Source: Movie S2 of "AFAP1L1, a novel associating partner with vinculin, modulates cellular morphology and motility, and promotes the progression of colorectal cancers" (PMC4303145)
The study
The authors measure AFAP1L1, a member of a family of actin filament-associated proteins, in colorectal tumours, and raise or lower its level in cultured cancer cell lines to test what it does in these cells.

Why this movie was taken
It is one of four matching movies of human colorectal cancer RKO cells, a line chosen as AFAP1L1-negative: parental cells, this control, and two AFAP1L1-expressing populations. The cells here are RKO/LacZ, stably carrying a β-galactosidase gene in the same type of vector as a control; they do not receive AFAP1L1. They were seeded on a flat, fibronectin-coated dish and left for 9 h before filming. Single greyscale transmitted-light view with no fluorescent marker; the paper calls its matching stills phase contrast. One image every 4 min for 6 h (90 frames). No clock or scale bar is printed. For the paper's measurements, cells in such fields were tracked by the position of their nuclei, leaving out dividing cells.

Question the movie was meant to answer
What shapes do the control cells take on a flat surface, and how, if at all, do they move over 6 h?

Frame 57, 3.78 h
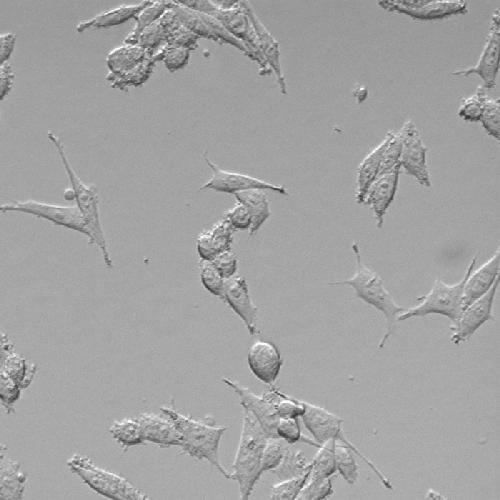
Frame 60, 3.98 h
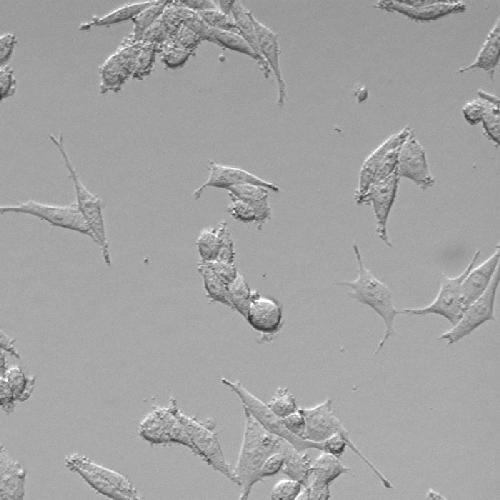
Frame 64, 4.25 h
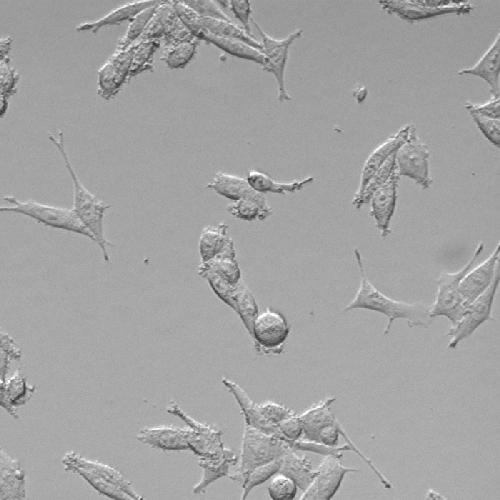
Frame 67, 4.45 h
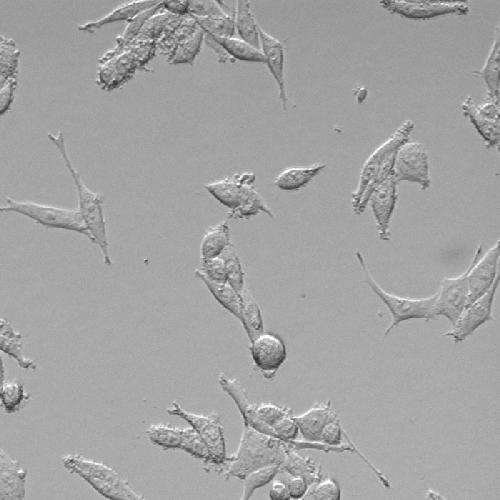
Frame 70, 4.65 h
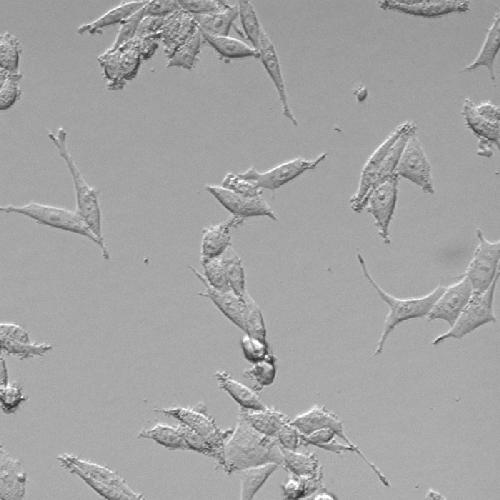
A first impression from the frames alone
Mitotic cell jumps away, then is carried back to its pre-jump position before dividing. The sphere jumps about one diameter onto the cluster between 3.91 and 3.98 h. By 4.45 h, while still a sphere, it lies almost exactly where it sat at 3.91 h, and two daughters are present at 4.52 h. The chain's lowest cell lengthens over the same interval. The earlier notes reported the jump and the outward drift but not the return. This weakens the idea that recoil relocates the division site. Possible causes are towing by the elongating neighbour, or a surviving fibre restoring the old position. The ragged remnant on the sphere's lower side travels with it, so it is not simply a deposit left on the dish.

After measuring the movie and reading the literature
Dividing cell snaps away, then drifts back
In one control cancer cell of one movie, a cell rounded up to divide was jerked more than its own diameter onto neighbouring cells, moved back over 24 minutes while touching a stretching neighbour, and divided close to where it had been before; what moved it back is untested.

First, what is not shown: the cause of the return. Neither fibre cutting nor membrane labelling is possible here, and two of my checks went against simple towing by the neighbour.

What is seen, in one cell: a spread, bipolar cell between an upper chain and a lower cluster rounded up. Between frames 59 and 60 it moved 38 px, more than its 33 px diameter, onto the lowest cell of the chain. It then moved back 43 px in six frames to within 5 px of its earlier centre and was two daughters in the next frame. Field drift is under 1 px, and the sphere is followed in every frame.

The jump looks like ordinary one-sided detachment under tension: the lower remnant separates first and the cell goes towards its remaining contact. Of two clearly recoiling spheres in this movie, one returned. The other stayed where it landed, moving at most 2 px per frame, and divided about 46 px from its start. So the first reader's inference that recoil does not relocate division holds for one cell of two.

The returning sphere touches a neighbour that is stretching the same way, and three of three spheres without contact hardly moved. That suggests contact matters. Four results limit it. The neighbour's nucleus moved only 25 px while the sphere moved 43. Step sizes correlate weakly (r=0.49, six steps). Ten of ten other touching spheres scored in S1 and the main movie moved only 1-18 px net, though I did not measure their neighbours' extension. And in S4, a touching sphere moved about 43 px in the direction opposite to its neighbour's nucleus, so it slid over the neighbour rather than being carried. Partial carriage with sliding remains my leading account, at about even odds; pull by the cell's own fringe or by unseen fibres is close behind.

The old position is probably not special: the sphere's last step was its largest, and the lower daughter went on past it. A fringe cone near the old remnant at frame 67 is the main point in favour of an anchor.

The paper left mitotic cells out of tracking and does not report this. The nearest work, PMC7614879, has daughters returning to the mother's footprint along retraction fibres; PMC10104879 has mitotic cells holding neighbours more firmly than matrix. What remains new is only that an undivided sphere returned, once. My searches found no such report, but they cover open titles and abstracts only.

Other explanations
(a) Surviving fibre or footprint, or the cell's own leading fringe, pulls it back, about 40%. For: fringe stays on the leading side and becomes a cone at f67 near the old remnant; the shortfall of the neighbour's movement leaves about 18 px unexplained by its nucleus; S4 shows a touching sphere moving without its neighbour; retraction fibres guide daughters back to the footprint in published work. Against: no line on the dish in f60-63 or f60-66 averages, while the same filter shows a faint strand above the sphere at f58-59 (by eye); a thinner fibre cannot be excluded; an elastic pull to an anchor should slow on arrival and this did not. New substrate adhesions of mitotic cells are weakly reinforced, which speaks against crawling by the fringe.
(b) Passive rolling or medium flow, about 10%. Against: debris and the non-contacting sphere stay put.
(c) Stage shift, splice or different cell, under 1%: excluded by drift measures and frame-by-frame tracking.

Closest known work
Nearest: PMC7614879 (opened, passages): retraction fibres tether mitotic cells and guide daughters back into the mother's footprint; Ras severs fibres, with more displacement and loss of footprint. Same: loss of attachment and re-occupation of the old site. Differs: there daughters return after anaphase; here the undivided sphere returns, touching a neighbour. Left as new: that timing, in one cell.
PMC10104879 (opened, passages): mitotic cells weaken matrix adhesion and strengthen adhesion to adjacent cells. Same: predicts a sphere held more by neighbours than dish. Differs: force spectroscopy, no carriage or return in passages read.
PMC7423972 (opened, passages): review; loose attachment by retraction fibres; forces between mitotic cells and neighbours.
PMC10165398 (opened by keyword): rounding during detachment; nothing on recoil and return found.
PMC7521479, PMC4910015 (abstracts only): fibres and spindle orientation.

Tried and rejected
My own earlier claim that S4 shows a sphere carried by its neighbour: rejected, they move in opposite directions. Hough circles failed (wrong circles, crop too small). The automatic linker makes false large steps: S1 f21-30 (39 px) and S4 f52-62 (42 px) are links between different objects; frames show no such jump. Many low-score S4 tracks are rounded interphase cells, so no movie-wide comparison of speeds is claimed. A check crashed before its plots; repeated in a check. Fibre search by averaging: none seen towards the old site, with only a by-eye positive control.

